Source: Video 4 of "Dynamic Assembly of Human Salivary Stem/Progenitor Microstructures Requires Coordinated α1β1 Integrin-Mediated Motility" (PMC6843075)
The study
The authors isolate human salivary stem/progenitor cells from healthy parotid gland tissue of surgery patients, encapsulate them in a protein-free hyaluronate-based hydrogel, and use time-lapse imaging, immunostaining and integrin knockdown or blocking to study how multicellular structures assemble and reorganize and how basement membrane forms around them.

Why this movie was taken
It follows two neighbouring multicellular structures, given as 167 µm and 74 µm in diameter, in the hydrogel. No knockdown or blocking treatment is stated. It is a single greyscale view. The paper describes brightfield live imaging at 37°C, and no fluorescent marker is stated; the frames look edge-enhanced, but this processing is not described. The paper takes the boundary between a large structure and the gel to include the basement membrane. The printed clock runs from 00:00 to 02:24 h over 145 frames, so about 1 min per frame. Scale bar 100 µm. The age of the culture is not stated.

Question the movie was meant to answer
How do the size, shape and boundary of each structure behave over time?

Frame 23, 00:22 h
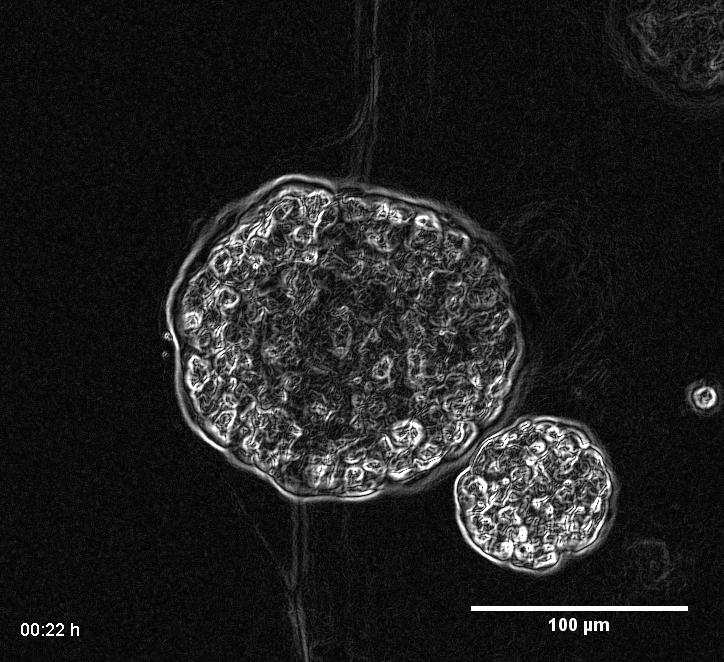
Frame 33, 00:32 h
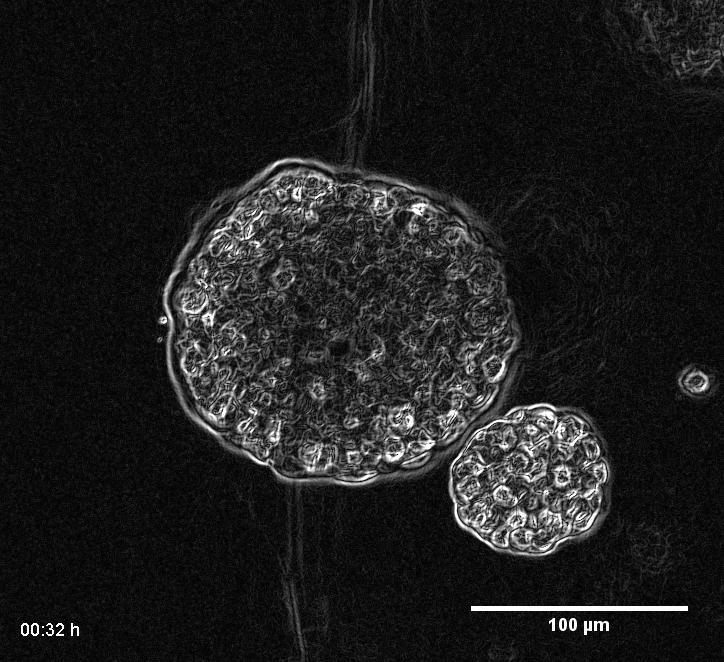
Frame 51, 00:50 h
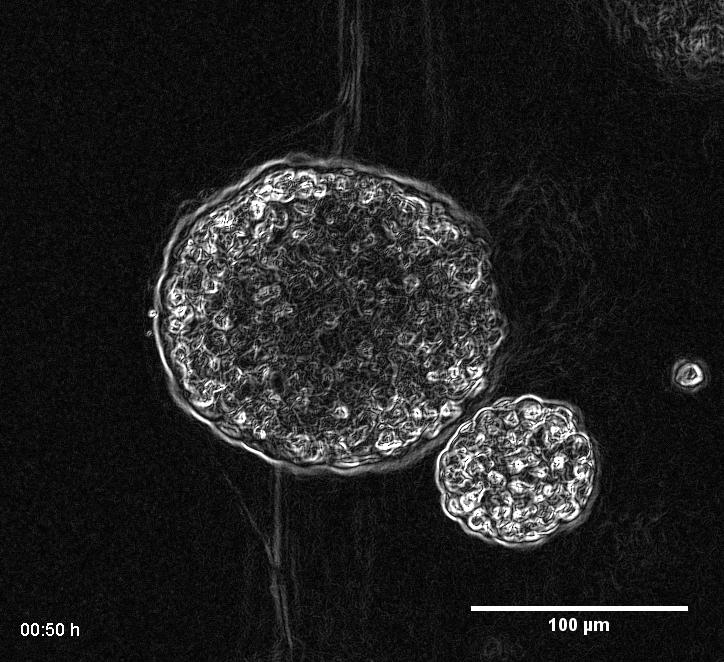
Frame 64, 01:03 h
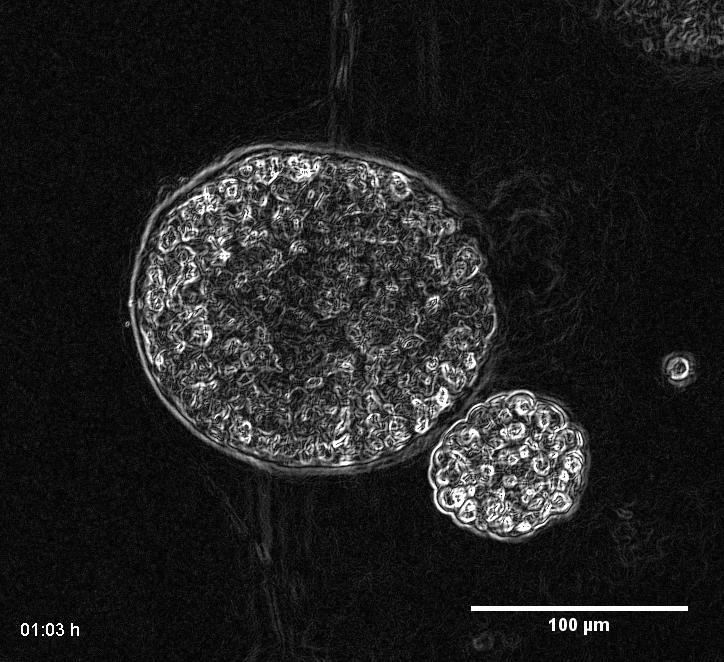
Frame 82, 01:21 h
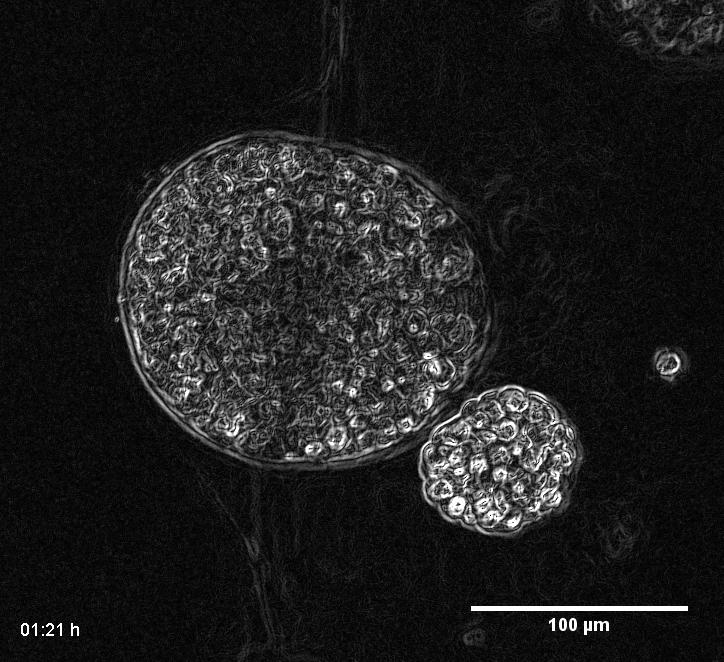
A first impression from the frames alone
Slow contraction ends in an abrupt swelling and partial recoil, a reversed sawtooth. Seen: mean diameter falls from about 154 to 148 µm, mostly between 00:32 and 01:00 h. It then rises about 14% in roughly 5 min (01:00–01:05 h) and falls back to about 161 µm by 01:21 h. The rim smooths as it widens, shows no break, and adjacent gel debris is pushed outward. Established: fluid-filled cysts and blastocysts commonly inflate slowly and collapse fast when the wall leaks or ruptures. Here the slow phase is inward and the fast phase outward, with no lumen visible. Inference: shared actomyosin tension may build up and then fail collectively, releasing a compressed cluster and drawing in water. Flattening along the unseen axis is the main alternative. Division cannot act this fast.

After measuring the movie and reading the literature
Slow shrinkage, sudden swelling: already reported, clock misleading
A ball of human salivary cells shrinks slowly, swells by about 13% in diameter within four frames, then shrinks back part of the way; the paper already describes this "popping", and its own numbers suggest that the swelling took roughly 20 minutes, not the 4-5 minutes on the printed clock.

What cannot be settled comes first. The movie shows one plane, with no stain and no inhibitor, so neither volume nor cause can be tested, and the printed clock is probably wrong.

Human salivary progenitor cells grown in a protein-free gel form balls that the paper shows wrapped in their own basement membrane. The larger ball shrinks from about 158 to 152.5 µm by frame 62, swells to 172.5 µm by frame 66, and returns to about 164 µm by frame 85. The jump is some fifty times the frame-to-frame noise and survives three edge thresholds. It is lopsided, mostly left and up. The fibres above and below it move apart.

Contraction followed by fast swelling occurs in 2 of 2 large structures. Video_3 goes from 148.9 to 140.0 and then 152.4 µm, but with little recoil, so recoil is clear in only 1 of 2. Fast swelling occurs in 3 of 5 structures: the main movie's small neighbour jumps about 65 frames later, while two structures of about 30 µm never do. In Video_3, 10 of 10 spaced gel features move outward during the jump, against 2 of 7 and 2 of 11 in control windows. This rules out a focus effect, but flattening would also push gel outward.

The time scale needs correcting. Fig 4D plots the Video_3 structure over 7 h. Fitting my trace to it gives about 4.8 min per frame. The legend's "36% within 25 min" and "59% within 15 min" point the same way for this movie. By inference, the swelling took about 20 min and the contraction about 5 h.

The event is in the source paper, as contractile and tensile phases and a "popping cycle", explained by a membrane that thins and breaks. I find some rim thinning before the jump in both movies, but while the ball is shrinking, and focus may contribute. Membrane yielding, loss of cell tension and water uptake all remain possible.

The two large structures swell within about two frames of each other, which could mean an outside trigger. Against it, neither small neighbour swelled then, and stage jitter is unrelated between the movies although the same test gives r 0.88-0.99 within a movie. I give it 10%.

Elsewhere, HeLa aggregates swell and burst but expel cells, and Hydra spheroids collapse on rupture. The finding is real but already reported; the useful addition is the clock.

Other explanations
1) Collective loss of actomyosin tension with water uptake (first reader). For: slow contraction precedes swelling in 2 of 2 large structures. Against: no reporter or inhibitor. About 25% as main driver; compatible with membrane yielding. 2) Flattening along z at constant volume. For: pushes gel outward in the plane too, so the gel test does not exclude it. Against: a 13% wider disc needs about 22% less height; Video_3's axis ratio stays 1.02-1.03, but flattening of a round ball would keep that, so this is weak. About 20%. 3) Focus or edge-filter artefact. Against: thresholds agree; gel moves only at the step; focus jumps come later (f86, f88). Under 3%. 4) Shared outside trigger. For: half-rise near f64 in the main movie and f65-66 in Video_3. Against: neither small neighbour swelled then (main movie 72.2 to 73.9 µm; Video_3 cluster shrank), and XY steps of the two movies do not correlate (r 0.10, -0.02) although two regions within one movie do (r 0.88-0.99). About 10%. 5) Division: too fast at either clock (inference).

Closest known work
Nearest: PMC6843075 (source, opened in part), the same event in the same movie. Left over: the recoil and lopsidedness of this structure, the gel displacement test and the clock correction. PMC8867140 (opened, passages): HeLa aggregates in soft collagen swell, build pressure and burst, dependent on integrin adhesion and contractility; cells stream out, whereas here the outline stays closed. PMC8664257 (opened, passages): Hydra spheroids inflate and deflate on rupture; opposite polarity, with a lumen. PMC8358442 (opened, passages): ovarian spheroids with a basement-membrane-like coat and a dynamic lumen; no abrupt swelling in the passages read. PMC7708487 (abstract opening only): mechano-osmotic model of connected cell clusters; a possible mechanism.

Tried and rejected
My first count of 14 of 14 gel features in Video_3 is withdrawn: several points lay on or beside one cluster and drift was not removed; a check replaces it. A threshold segmentation merged the two structures and a watershed returned nothing; neither is used. A fit for the small structure crashed and was replaced. A first tracker froze; a check is the repaired run. A first attempt to size the Video_3 cluster returned nothing; a check worked. Shared stage jitter was sought at lags -4 to +4: no XY link, with a positive control at r 0.88-0.99. Brightness steps gave one r of 0.33 at lag -2 among nine lags, which I treat as chance. A multi-position stage could give independent jitter within one session, so separate sessions are not proved.

